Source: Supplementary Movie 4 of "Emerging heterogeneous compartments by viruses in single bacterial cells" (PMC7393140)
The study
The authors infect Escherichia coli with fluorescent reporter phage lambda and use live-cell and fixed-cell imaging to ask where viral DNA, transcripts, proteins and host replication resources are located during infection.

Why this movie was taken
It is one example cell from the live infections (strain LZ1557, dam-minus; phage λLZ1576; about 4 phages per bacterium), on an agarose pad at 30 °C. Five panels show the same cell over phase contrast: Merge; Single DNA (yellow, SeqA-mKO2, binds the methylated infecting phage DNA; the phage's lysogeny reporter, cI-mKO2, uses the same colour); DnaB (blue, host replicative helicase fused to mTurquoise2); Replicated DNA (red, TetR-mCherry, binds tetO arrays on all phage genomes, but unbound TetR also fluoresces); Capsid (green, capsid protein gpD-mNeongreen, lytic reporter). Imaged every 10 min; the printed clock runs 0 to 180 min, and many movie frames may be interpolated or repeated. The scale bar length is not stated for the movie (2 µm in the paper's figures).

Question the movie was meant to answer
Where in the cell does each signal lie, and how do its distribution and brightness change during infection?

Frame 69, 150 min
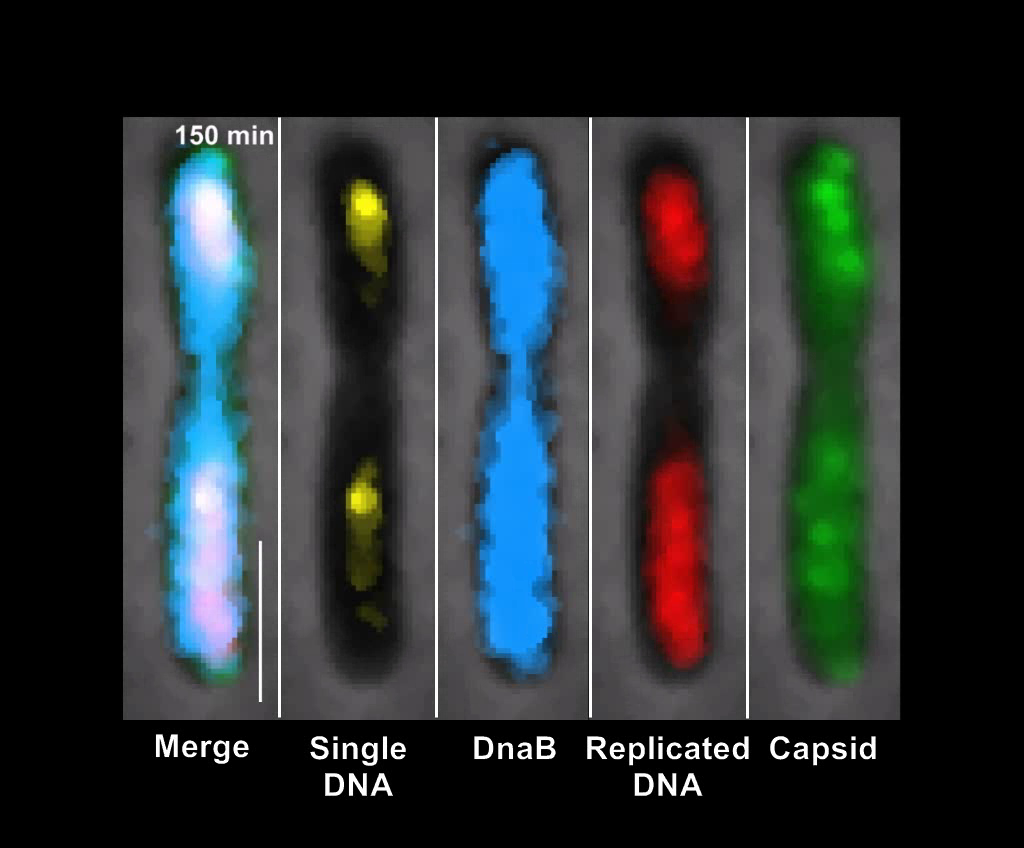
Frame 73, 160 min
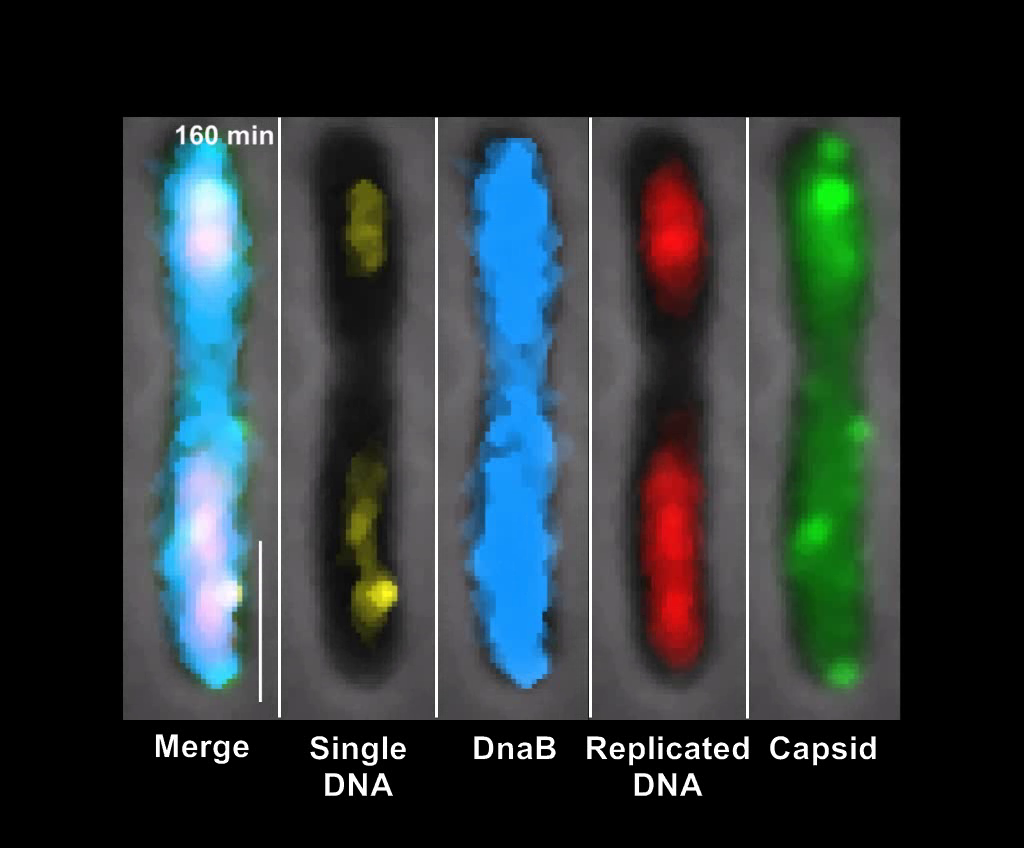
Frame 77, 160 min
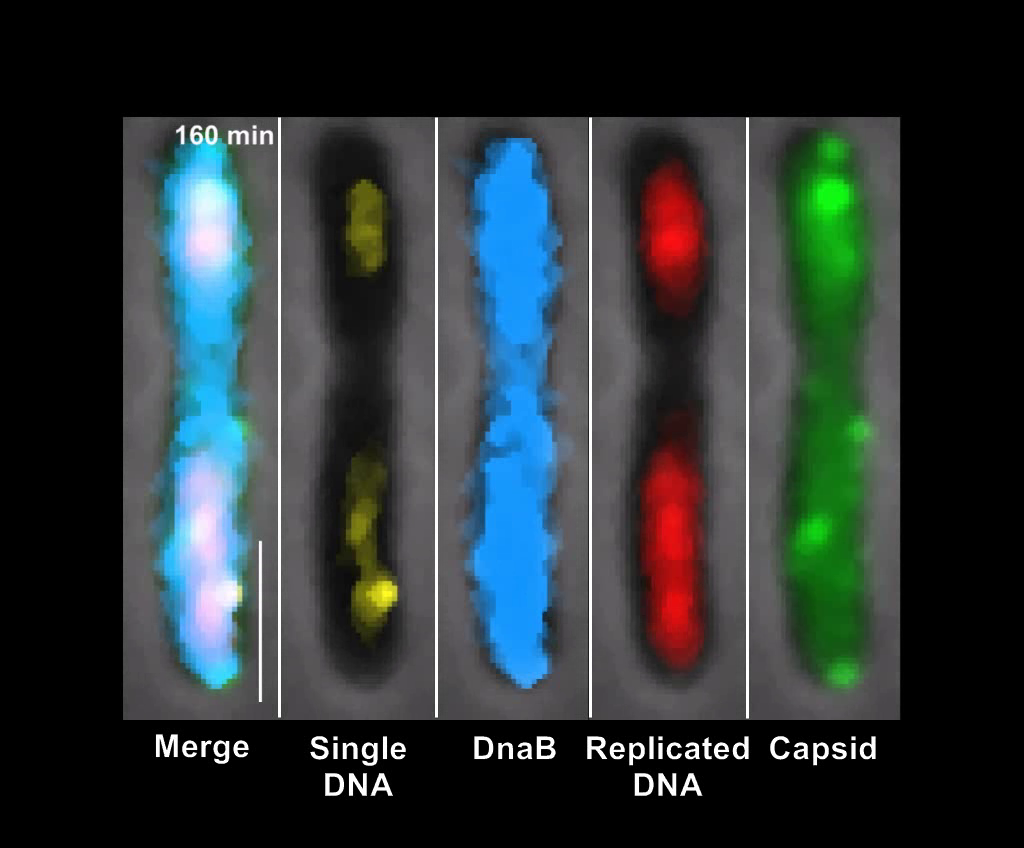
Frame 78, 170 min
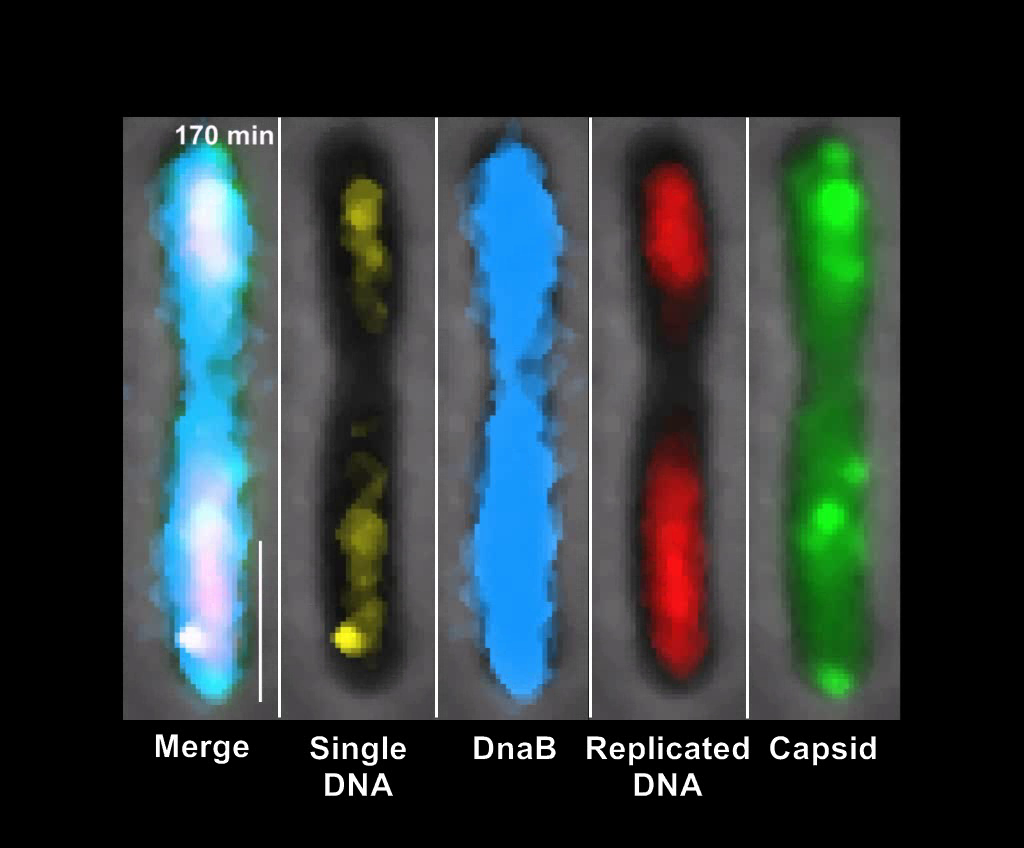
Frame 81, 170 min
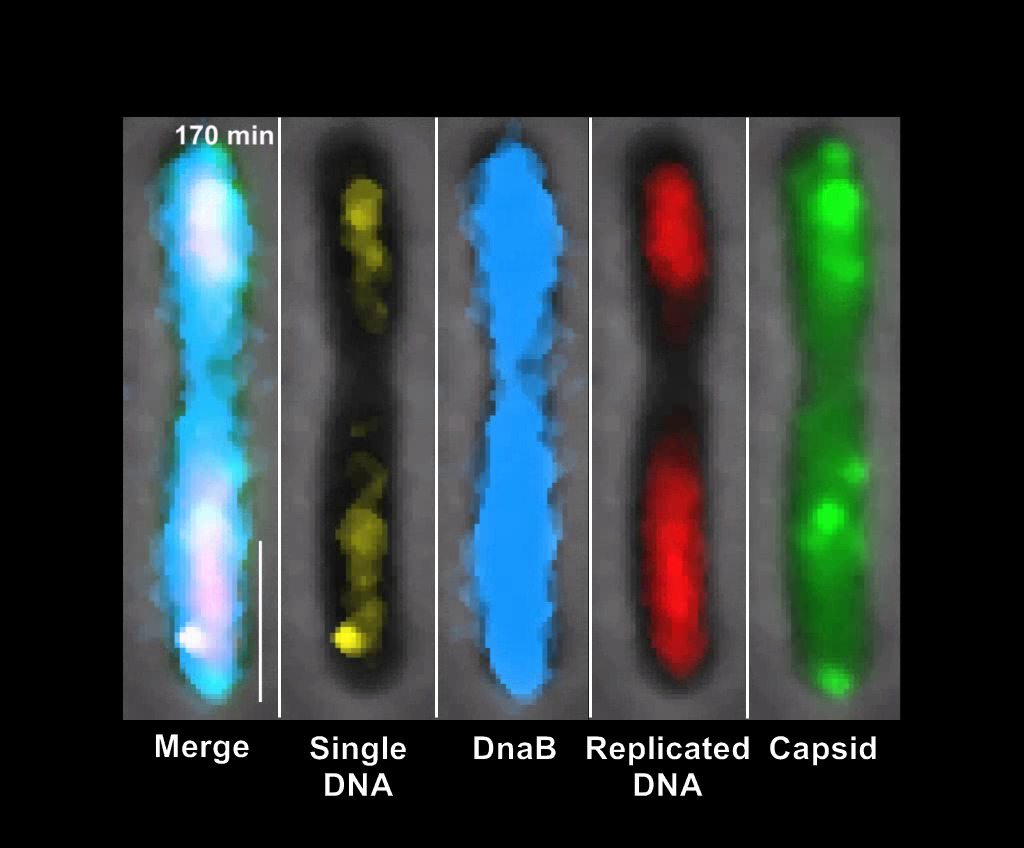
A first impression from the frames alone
Late mKO2 signal spreads along the replicated DNA in a host that cannot methylate new copies. Frames: mKO2 starts as compact foci, but from 150 min it lengthens into streaks and by 180 min covers much of both TetR pools, with the constriction almost empty. Established: the dam-minus host does not methylate new strands, so strong SeqA sites should not increase, and a free soluble CI reporter should spread more evenly. Inference: SeqA may bind abundant unmethylated GATC sites weakly, recombination may scatter methylated strand segments through linked copies, or the lysogeny reporter may be made but be unevenly distributed. The second idea would make SeqA a record of strand exchange within the pool.

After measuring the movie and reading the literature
Late yellow glow fills the viral DNA pools
In one infected cell, a yellow tag meant to mark only the original viral DNA brightens late and fills both clumps of copied viral DNA; the paper's own figure plots this, its cause is untested, and weak tag binding, a shared reporter dye or colour leakage explain it more simply than DNA strand exchange.

The tests that would identify the late yellow protein (phage without cI-mKO2, host without SeqA-mKO2, unmethylated phage) cannot be run on these movies, so the cause stays untested.

When lambda enters this dam-minus host its methylated DNA carries SeqA-mKO2 and shows as a yellow focus. New copies should stay dark. The first reader saw yellow spread over both pools of copied DNA and suggested, among other causes, strand exchange.

The spread is real in this cell. Only 19 frames are independent, but median yellow in the pools climbs from 0 at 130 min to 90 units at 180 min, and pool coverage from 27% to 96%, at stated fixed contrast. It is not general: of three lytic cells seen, one fills fully, Movie 3 partly, and the cell in Supplementary Fig. 1a keeps a compact focus to 180 min.

Two parts of the argument change under test. The empty constriction is weak evidence, because in the lysogenic movie early yellow is also nearly absent there. Pool confinement is better supported by slices of matched capsid signal: those outside the pools were dimmer in 68 of 73 comparisons here and 23 of 23 in Movie 3, though slices of one cell are not independent. And strand scattering alone does not fit: methylated sites are fixed in number, so dispersal should dim a thresholded image, yet visible yellow grows about eightfold from 80 to 180 min.

Weak SeqA binding to bulk unmethylated phage DNA leads narrowly (35%). Uninfected SeqA-mKO2 was narrower than free TetR in 4 of 5 objects in an early frame but 2 of 4 later, and a review reports weak binding to unmethylated origin DNA. Against it, within the pools yellow does not steadily follow TetR (Spearman -0.10 at 180 min), and SeqA concentration does not rise in uninfected cells. The lysogeny reporter (30%) shares the dye, starts at a similar time in Movie 2, and appeared in 67 of 1,006 infections as mixed-vote lytic cells in earlier work. Green-to-yellow crosstalk (20%) is reported by the same group; in Movie 3 at 180 min yellow follows capsid inside the pool (0.80).

The source paper prints the pattern: Fig. 1g,h shows yellow along both pools and a kymograph widening into two bands. Its supplement says methylated strands shuffle anywhere within the TetR cluster, and Supplementary Fig. 4 plots the related SeqA-DnaB separation. I found no account of the late brightening. What is left is mainly a caution about reading late SeqA signal.

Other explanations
(1) CI-mKO2 made late in a lytic cell, about 30%. For: diffuse yellow starts at about 150-180 min in lysogenic Movie 2; it would vary between cells, as seen; mixed-vote lytic cells expressing a lysogenic reporter were 67/1,006 infections in an earlier paper; reporter is a separate protein; early reporter also looks confined through the black level. Against: 42 of 44 green- and width-matched slices outside the pools are dimmer in Movie 4. (2) Green-to-yellow spillover, alone or lifting SeqA over the black level, about 20%. For: same group reports this crosstalk (filters not checked); capsid rises from about 100 min; in Movie 3 at 180 min yellow follows green within the pool (0.80). Against: partial correlation with green 0.00-0.12 at 160-180 min in Movie 4 and the green-matched slices. (3) Methylated strand segments scattered by segregation or recombination as main source, about 10%. For: the supplement says methylated strands can lie anywhere in the TetR cluster, and foci move. Against: methylated sites are fixed in number, so dispersal through a thresholded display should dim the signal, yet visible yellow rises about 8-fold from 80 to 180 min. The remaining few per cent: red spillover (red is at least as bright at 0 min with yellow confined to foci), display rescaling (fixed contrast stated) and mixtures.

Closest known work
Nearest: PMC7393140 (source, opened in passages): same cell and spread plotted, strand shuffling proposed; intensity rise not discussed. PMC5303824 (opened in passages): SeqA-mKO2 in a dam-minus host, separate CI-mKO2 reporter, green-to-yellow crosstalk, mixed-vote lytic cells; no late label of phage DNA pools found there. PMC5300877 (opened in passages): SeqA-YFP in a dam-minus host tracks the first two copies of each phage DNA; no late pool-shaped signal in passages read. PMC13337833 (review, opened in passages): SeqA binds unmethylated DNA more weakly than hemimethylated; not phage infection. Left as new: only the measured late brightening and the caution about reading late SeqA signal.

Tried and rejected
A geometric cell-thickness model of a soluble protein fitted Movie 4 poorly (r 0.42 at 180 min), but also lysogenic Movie 2 (0.31-0.62 at 160-200 min), so its failure says nothing. The empty constriction as proof of binding was dropped after Movie 2. Correlation with red alone was dropped because early yellow in Movie 2 also correlates with free TetR (0.79 at 180 min). A single hand-picked slice pair was replaced by all matched slices. DnaB is unusable as a soluble reference (96% of the cell saturated at 180 min), and green is imperfect because gpD is enriched in clusters. Black level estimated at about 70-100 units in Movie 2 at 170-200 min; whether contrast matches between movies is unknown.

